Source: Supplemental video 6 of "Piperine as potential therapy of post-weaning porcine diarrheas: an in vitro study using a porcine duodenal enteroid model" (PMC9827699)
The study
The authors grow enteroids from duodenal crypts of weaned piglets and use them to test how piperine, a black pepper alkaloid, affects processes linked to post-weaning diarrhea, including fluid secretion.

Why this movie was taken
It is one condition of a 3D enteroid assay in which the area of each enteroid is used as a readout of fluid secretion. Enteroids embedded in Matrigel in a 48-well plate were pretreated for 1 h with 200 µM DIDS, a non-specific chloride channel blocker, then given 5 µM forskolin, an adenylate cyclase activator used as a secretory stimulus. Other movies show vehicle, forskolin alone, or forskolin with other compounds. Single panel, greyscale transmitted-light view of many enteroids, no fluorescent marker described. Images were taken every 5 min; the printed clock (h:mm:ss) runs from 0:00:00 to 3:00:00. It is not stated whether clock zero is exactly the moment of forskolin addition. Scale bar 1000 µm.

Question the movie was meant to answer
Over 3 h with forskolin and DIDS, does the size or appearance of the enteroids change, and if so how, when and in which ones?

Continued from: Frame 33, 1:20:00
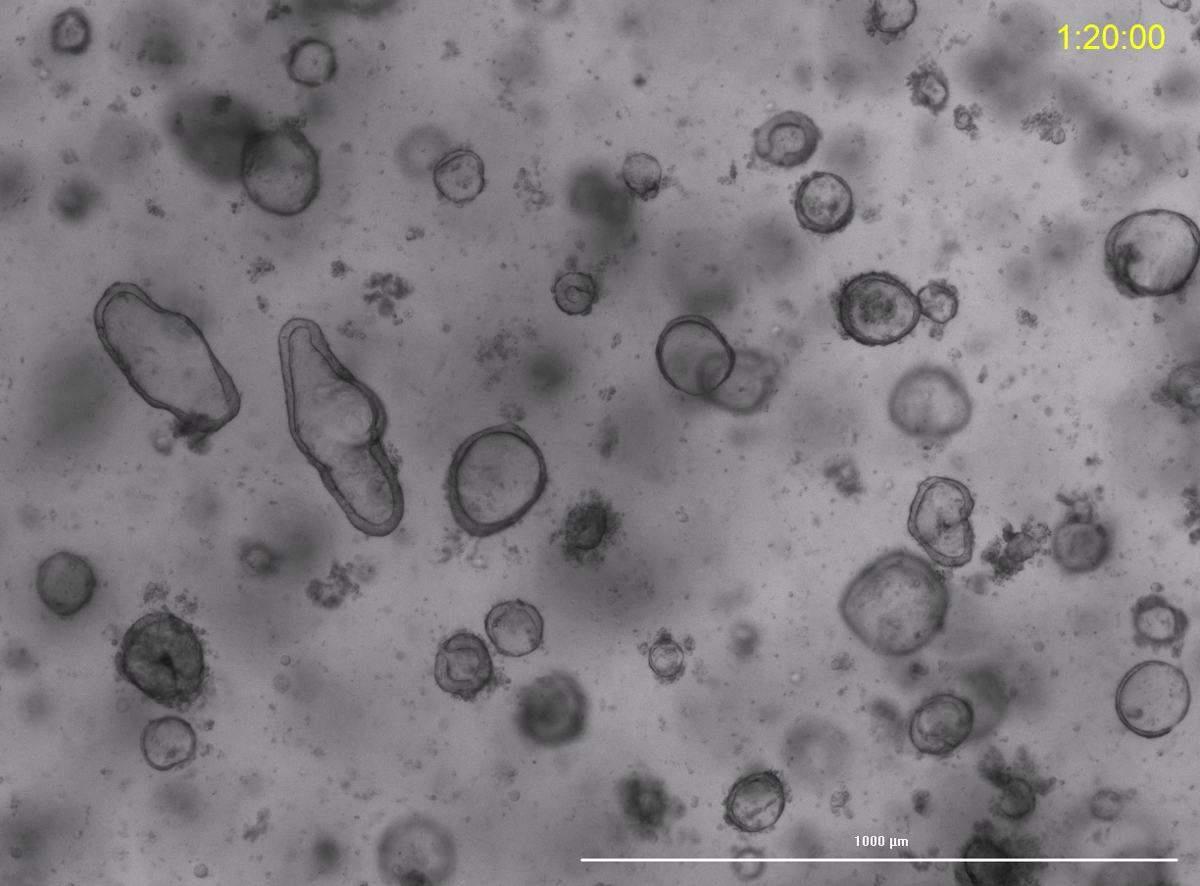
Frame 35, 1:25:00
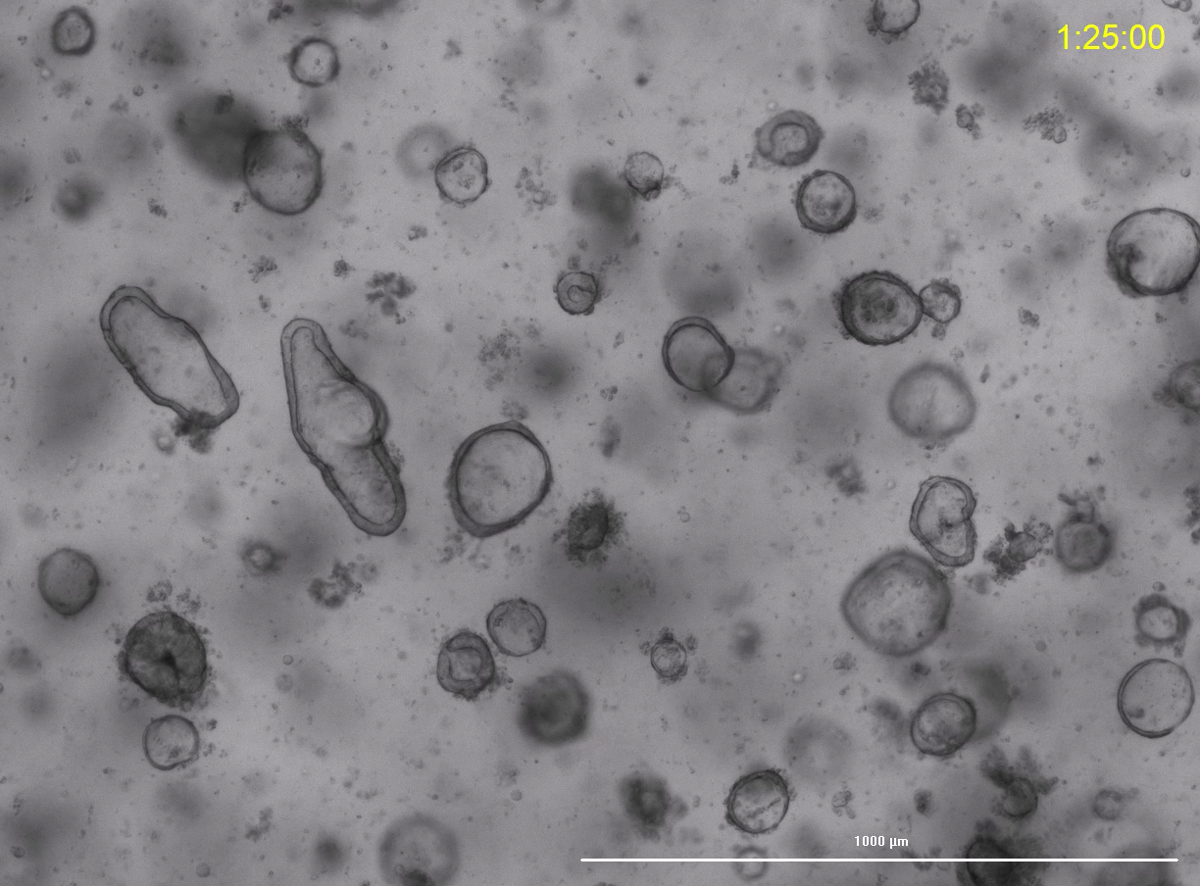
The enteroids still secrete under DIDS, but each one fills or leaks on its own schedule. The oval enteroid keeps refilling, widening slightly to about 170 µm, and several small round ones hold or gain a little.

The left elongated enteroid, near balance at 1:20, now contracts: its body narrows and shortens slightly, and its wall thickens and becomes wavier. This third, milder loss fits the epithelium recoiling as fluid escapes, and its recurrence makes a persistent weak point or pressure threshold more plausible. The central enteroid overlapping a blurred neighbour also drops from about 130 to 120 µm with a thicker wall.

Near the upper right, a small debris-collared enteroid loses its visible lumen and now resembles a compact clump. It has probably collapsed, though tilting out of focus is possible; later refilling would show that its epithelium can still seal.

The right elongated enteroid and the large dense one show no clear change.

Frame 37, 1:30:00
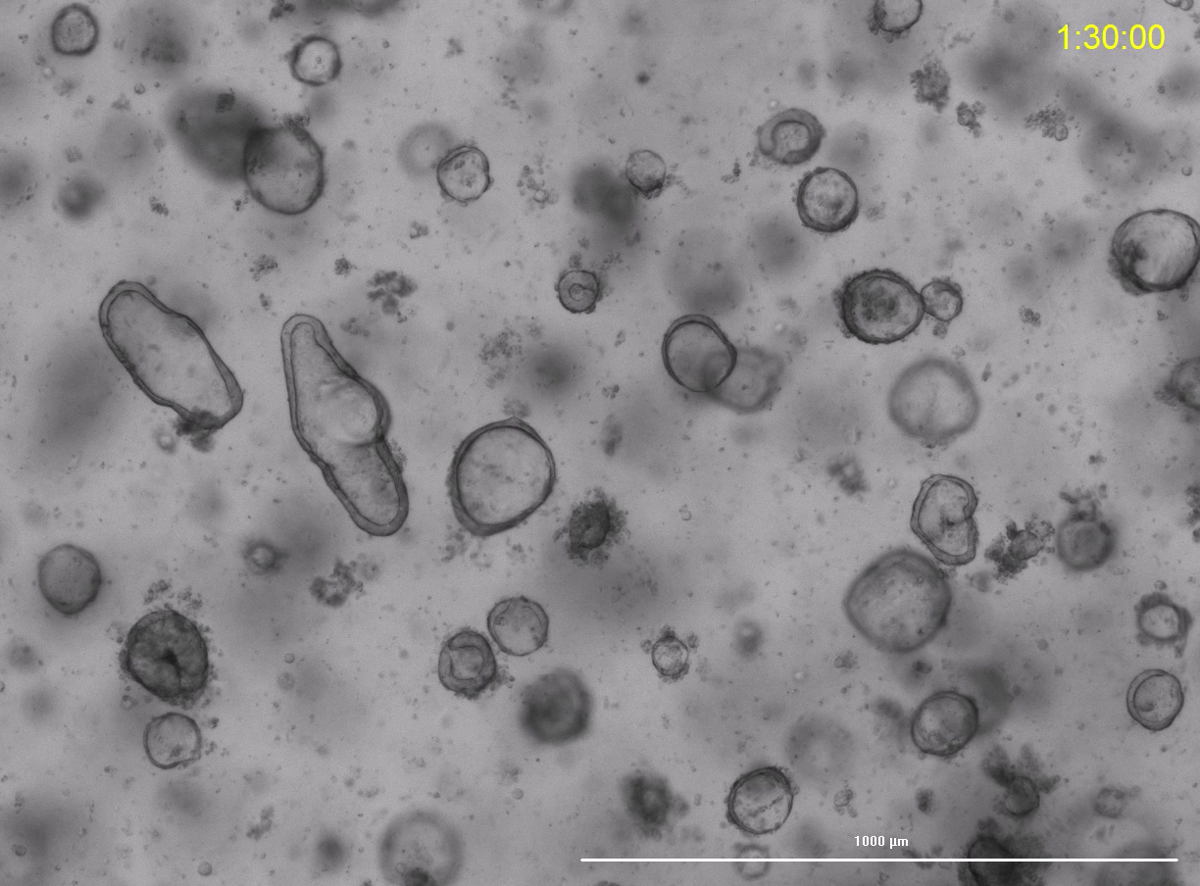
Most enteroids keep secreting against DIDS at 90 minutes, while one abruptly loses much of its fluid. The thin-walled enteroid near the lower right edge shrinks from about 130 to 95 µm and its wall thickens. If it is roughly spherical, it has lost over half its volume within 5 minutes. Such a large loss, confined to one enteroid, fits fluid escaping through a breach or opened junctions and the stretched epithelium recoiling. It is hard to explain by DIDS, which would reach all the enteroids.

Others are gaining: the oval enteroid widens to about 175 µm, and the left elongated one begins to refill after its 1:25 contraction, lengthening slightly with a smoother wall. This again suggests resealing with CFTR-type secretion still active.

The enteroid near the upper right edge and the large round one at lower right contract slightly, perhaps from small leaks. The collapsed debris-collared one near the upper right shows no refilling, and the large dense one remains unresponsive.

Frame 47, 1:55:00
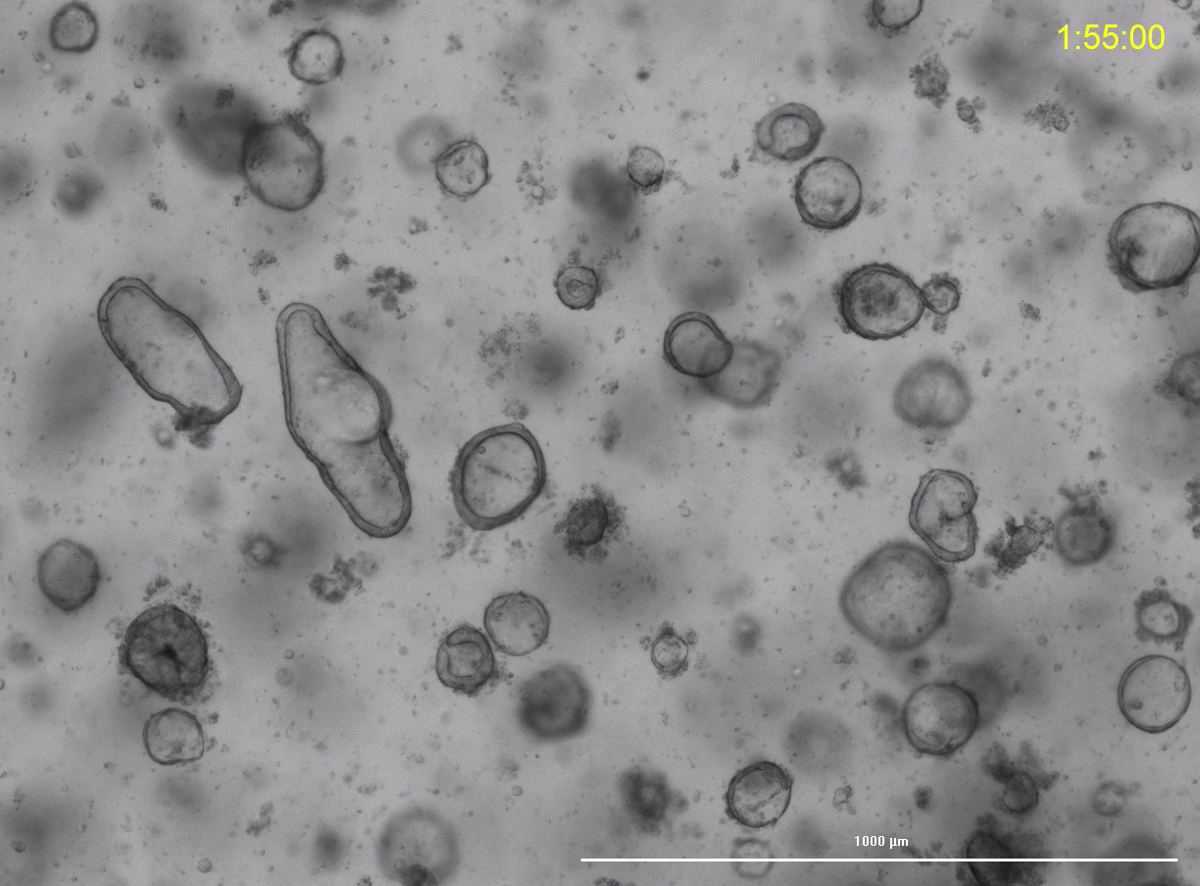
The epithelium still secretes against DIDS nearly two hours in, and the enteroid that collapsed at 1:30 now gives strong evidence of resealing. The thin-walled enteroid near the lower right edge refills progressively from about 100 to 130 µm across, roughly doubling its volume if near-spherical. Its cells therefore survived the collapse, and apical anion exit, possibly through CFTR, remains active.

Others leak on their own schedules. The left elongated enteroid fills until 1:40, then collapses for a fourth time, losing about a fifth of its area by 1:45, and begins to refill by 1:55. The oval enteroid falls in steps from about 170 to 140 µm wide between 1:30 and 1:40 as its wall thickens, then partly recovers to about 150 µm. The central enteroid overlapping a blurred neighbour holds until 1:35, drops to about 100 µm by 1:45, then partly refills. The debris-collared one near the lower edge collapses again by 1:40, for the third time from much the same size, which favours a pressure or stretch threshold. Loss again outpaces recovery, as expected for a brief leak followed by slower secretion.

The right elongated enteroid lengthens by about 20 µm, with no second collapse. The large dense enteroid stays unresponsive, and the collapsed debris-collared clump shows no refilling.

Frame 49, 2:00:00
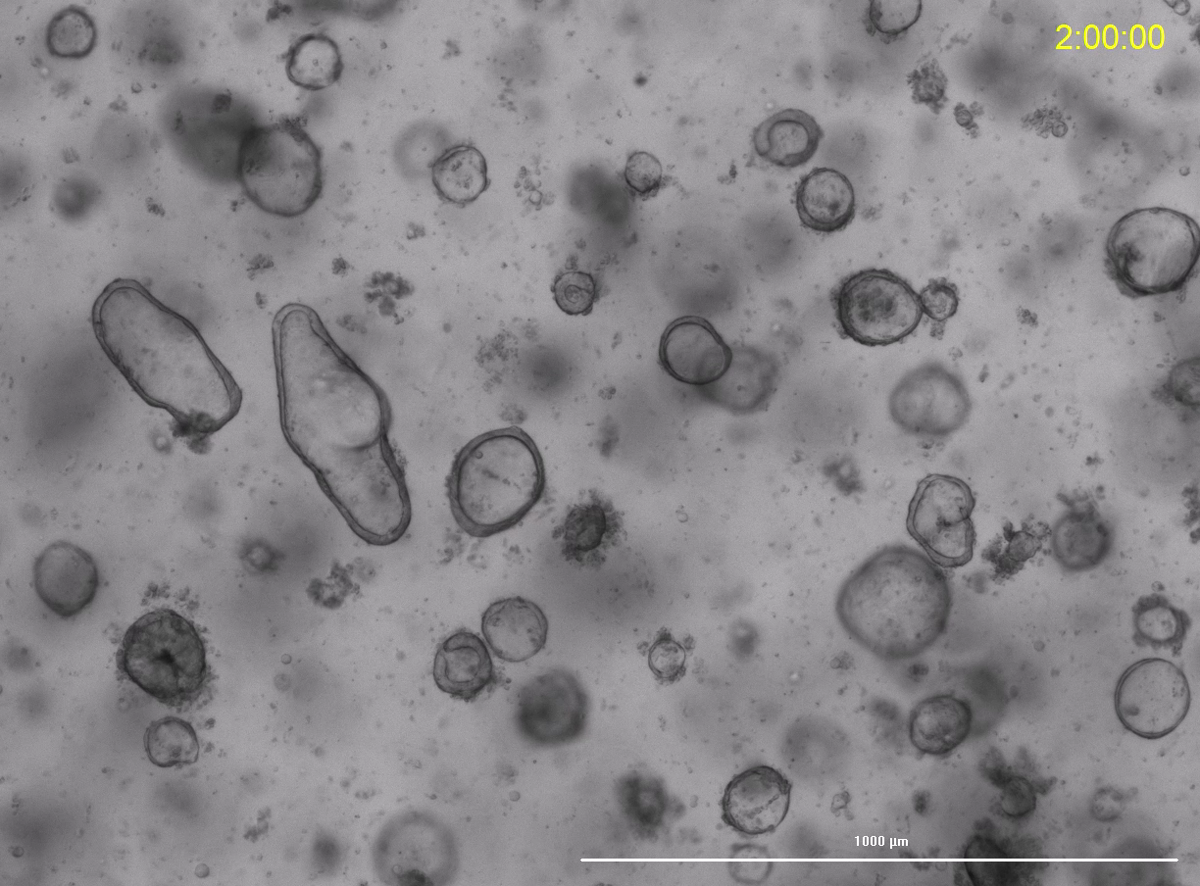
The epithelium still secretes against DIDS at two hours, with slow filling in several enteroids and sudden loss in a few others. The central enteroid overlapping a blurred neighbour widens from about 112 to 118 µm, extending the recovery from its earlier drop. The left elongated enteroid regains nearly a tenth of its area, the right one and the oval one broaden slightly, and the thin-walled one near the lower right edge gains a little. These continued gains suggest that anion exit, possibly through CFTR, is still active.

Three round enteroids deflate within these 5 minutes as their walls thicken. One, just below the large round enteroid at lower right, falls from about 128 to 104 µm. Another, in the upper right above the dark-centred enteroid with a small satellite, falls from about 118 to 106 µm. The third, a small one below the large dense enteroid, falls from about 102 to 91 µm. If near-spherical, they lost roughly a quarter to nearly half of their volume, which fits a local leak and elastic recoil better than late DIDS block. Whether they reseal remains to be seen. The large dense enteroid is unchanged.

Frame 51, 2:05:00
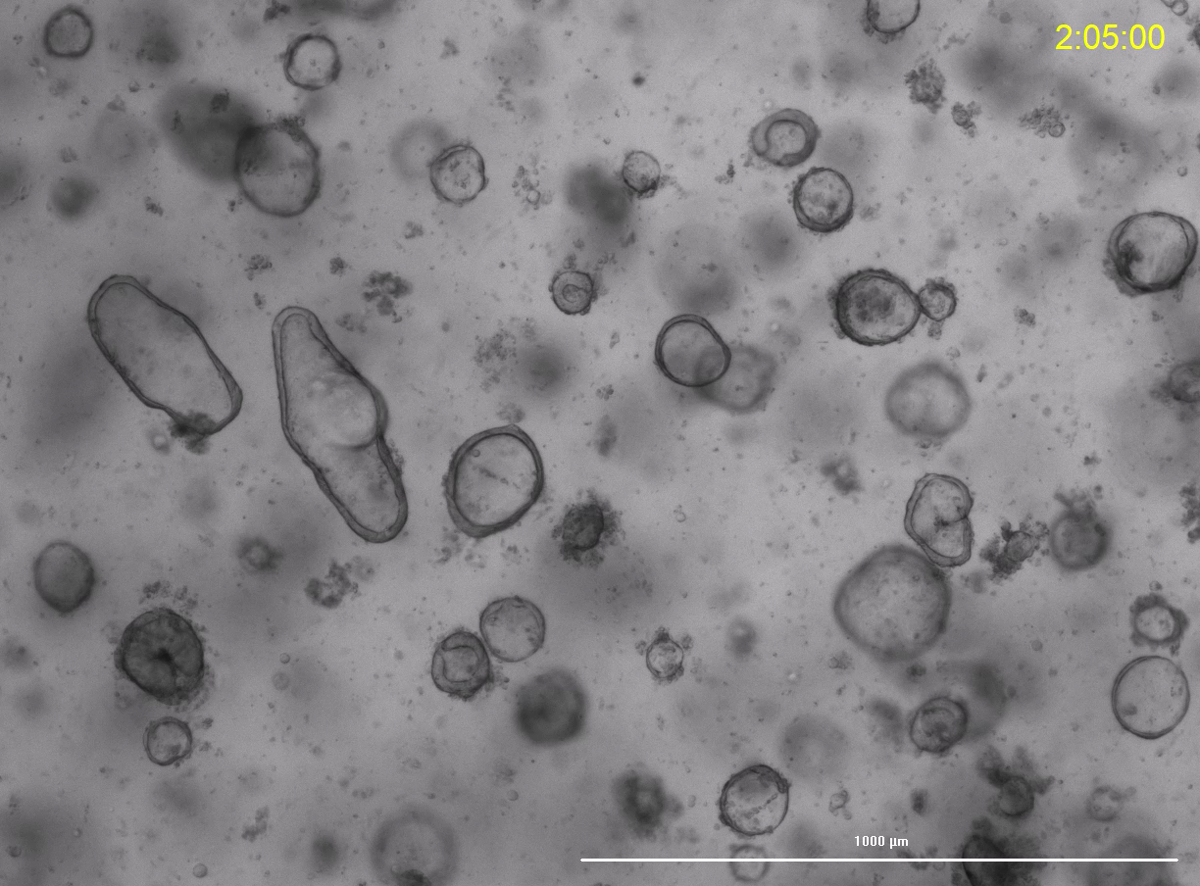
Secretion is still refilling most in-focus enteroids against DIDS, while a few leak locally. The central enteroid overlapping a blurred neighbour widens from about 118 to 124 µm, continuing its slow recovery. The left elongated, oval, large round and thin-walled right-edge enteroids also gain slightly. Each gain is small, but the shared direction suggests that cAMP-driven anion exit, possibly through CFTR, persists.

The enteroid near the upper right edge loses fluid instead: it contracts by nearly a tenth of its area and its wall thickens, consistent with partial leakage and elastic recoil. The right elongated enteroid also shrinks very slightly. The small one below the large dense enteroid keeps deflating, from about 91 to 85 µm.

The other two enteroids that deflated by 2:00 now differ. The one above the dark-centred enteroid has stopped shrinking and may be starting to refill, suggesting it resealed. The one below the large round enteroid shrinks further, from about 104 to 97 µm, so it is probably still leaking. The large dense enteroid remains unchanged.

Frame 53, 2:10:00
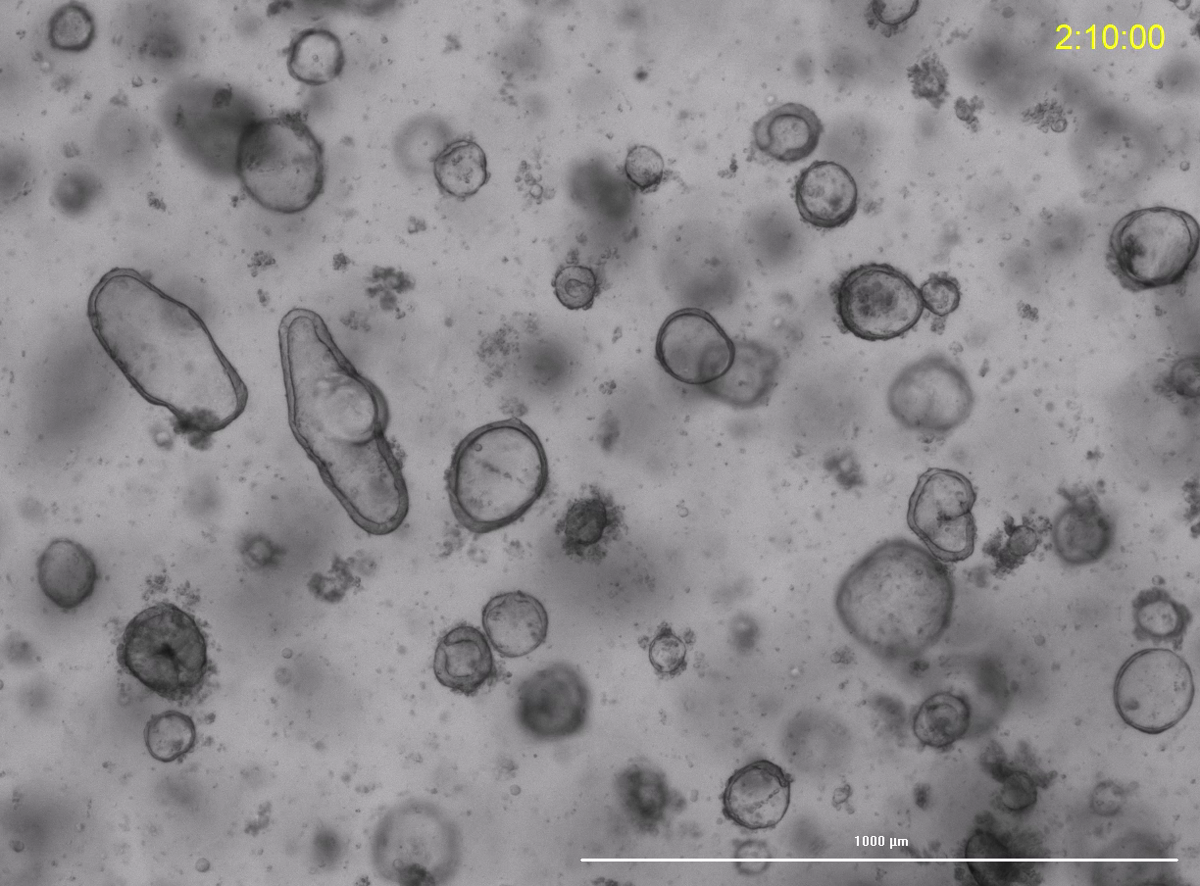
Secretion continues to fill most in-focus enteroids under DIDS, while the right elongated enteroid now loses fluid. It shortens by about 15 µm and narrows by nearly 10 µm at mid-body, and its wall thickens, most visibly around the upper end. A partial leak with elastic recoil is the likeliest cause, though active contraction of the epithelium remains possible. This is its first clear loss since the collapse at 0:20–0:30, and a milder one, with the lumen staying open. After a long refill, leakage at high filling could mean that pressure again opened a weak point, but no breach is visible.

Its left neighbour meanwhile widens and lengthens slightly. The oval, central and thin-walled right-edge enteroids also gain a little, as does the one at upper left, so cAMP-driven anion exit probably persists. These opposite responses in neighbours again favour local sealing failure over late DIDS block.

The debris-collared enteroid near the upper right that collapsed at 1:25 shows a small pale lumen again, an early sign that it has resealed. The enteroid below the large round one still shows no recovery, and the large dense one remains unresponsive.

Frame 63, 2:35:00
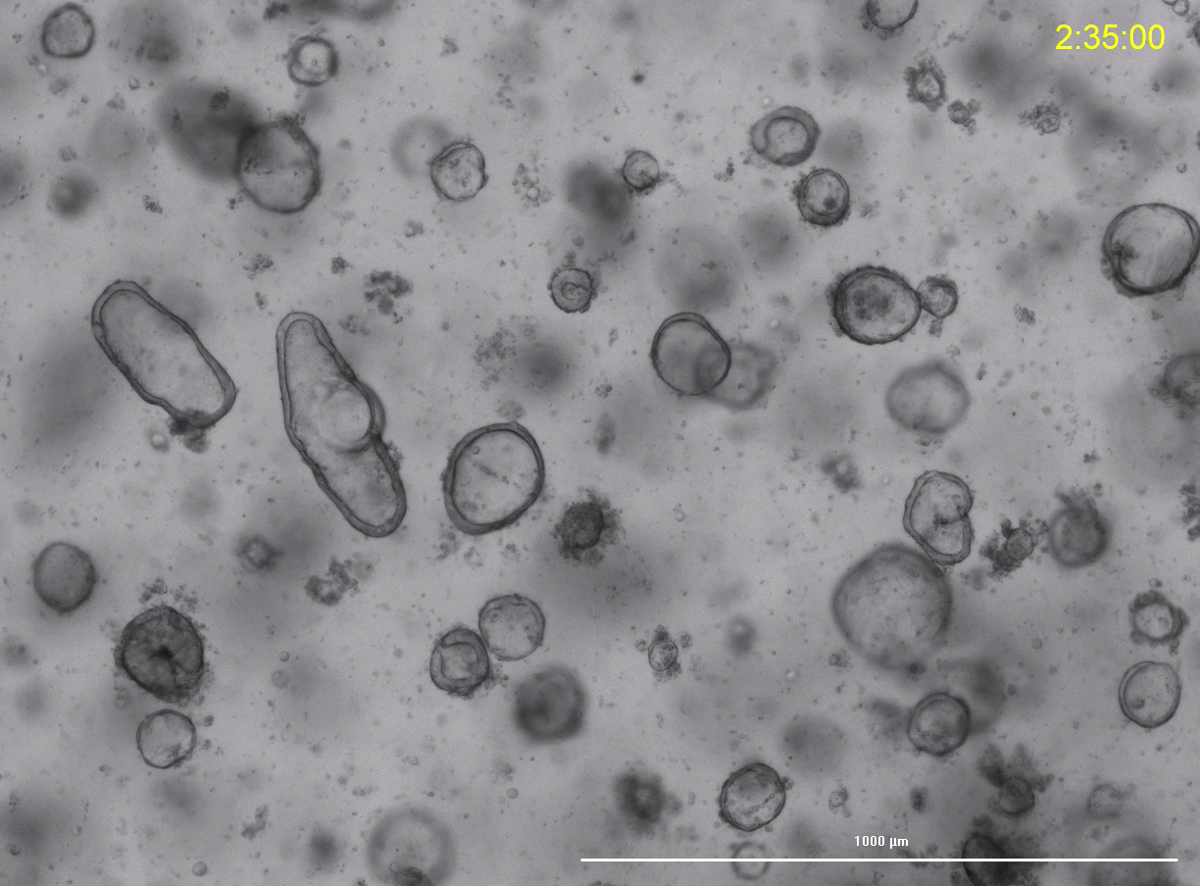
The enteroids keep cycling between slow secretory filling and sudden loss under DIDS, and three that looked unrecovered now refill. The one below the large round enteroid gradually widens from about 95 to 108 µm and the one below the large dense enteroid from about 87 to 101 µm. The debris-collared one near the upper right, a clump since 1:25, reopens a lumen that widens frame by frame, so its collapse was reversible and not just lost focus. These epithelia therefore probably resealed while anion export, possibly through CFTR, continued.

Between 2:20 and 2:25 the left elongated enteroid narrows sharply, from about 170 to 140 µm at mid-body, and begins to refill only at 2:35. The thin-walled right-edge one peaks near 140 µm at 2:10, drops most between 2:20 and 2:25, and drifts on down to about 111 µm. Both walls thicken. These are repeat collapses in the same enteroids, consistent with a weak point or pressure threshold, though no breach is visible. The central enteroid fills to its largest size so far, about 148 µm, by 2:30, then loses a sixth of its area by 2:35. The enteroid above the dark-centred one also regains fluid until 2:30, then falls to about 95 µm, so any resealing was temporary. Losses this local still argue against late DIDS block. The large dense enteroid remains unresponsive.

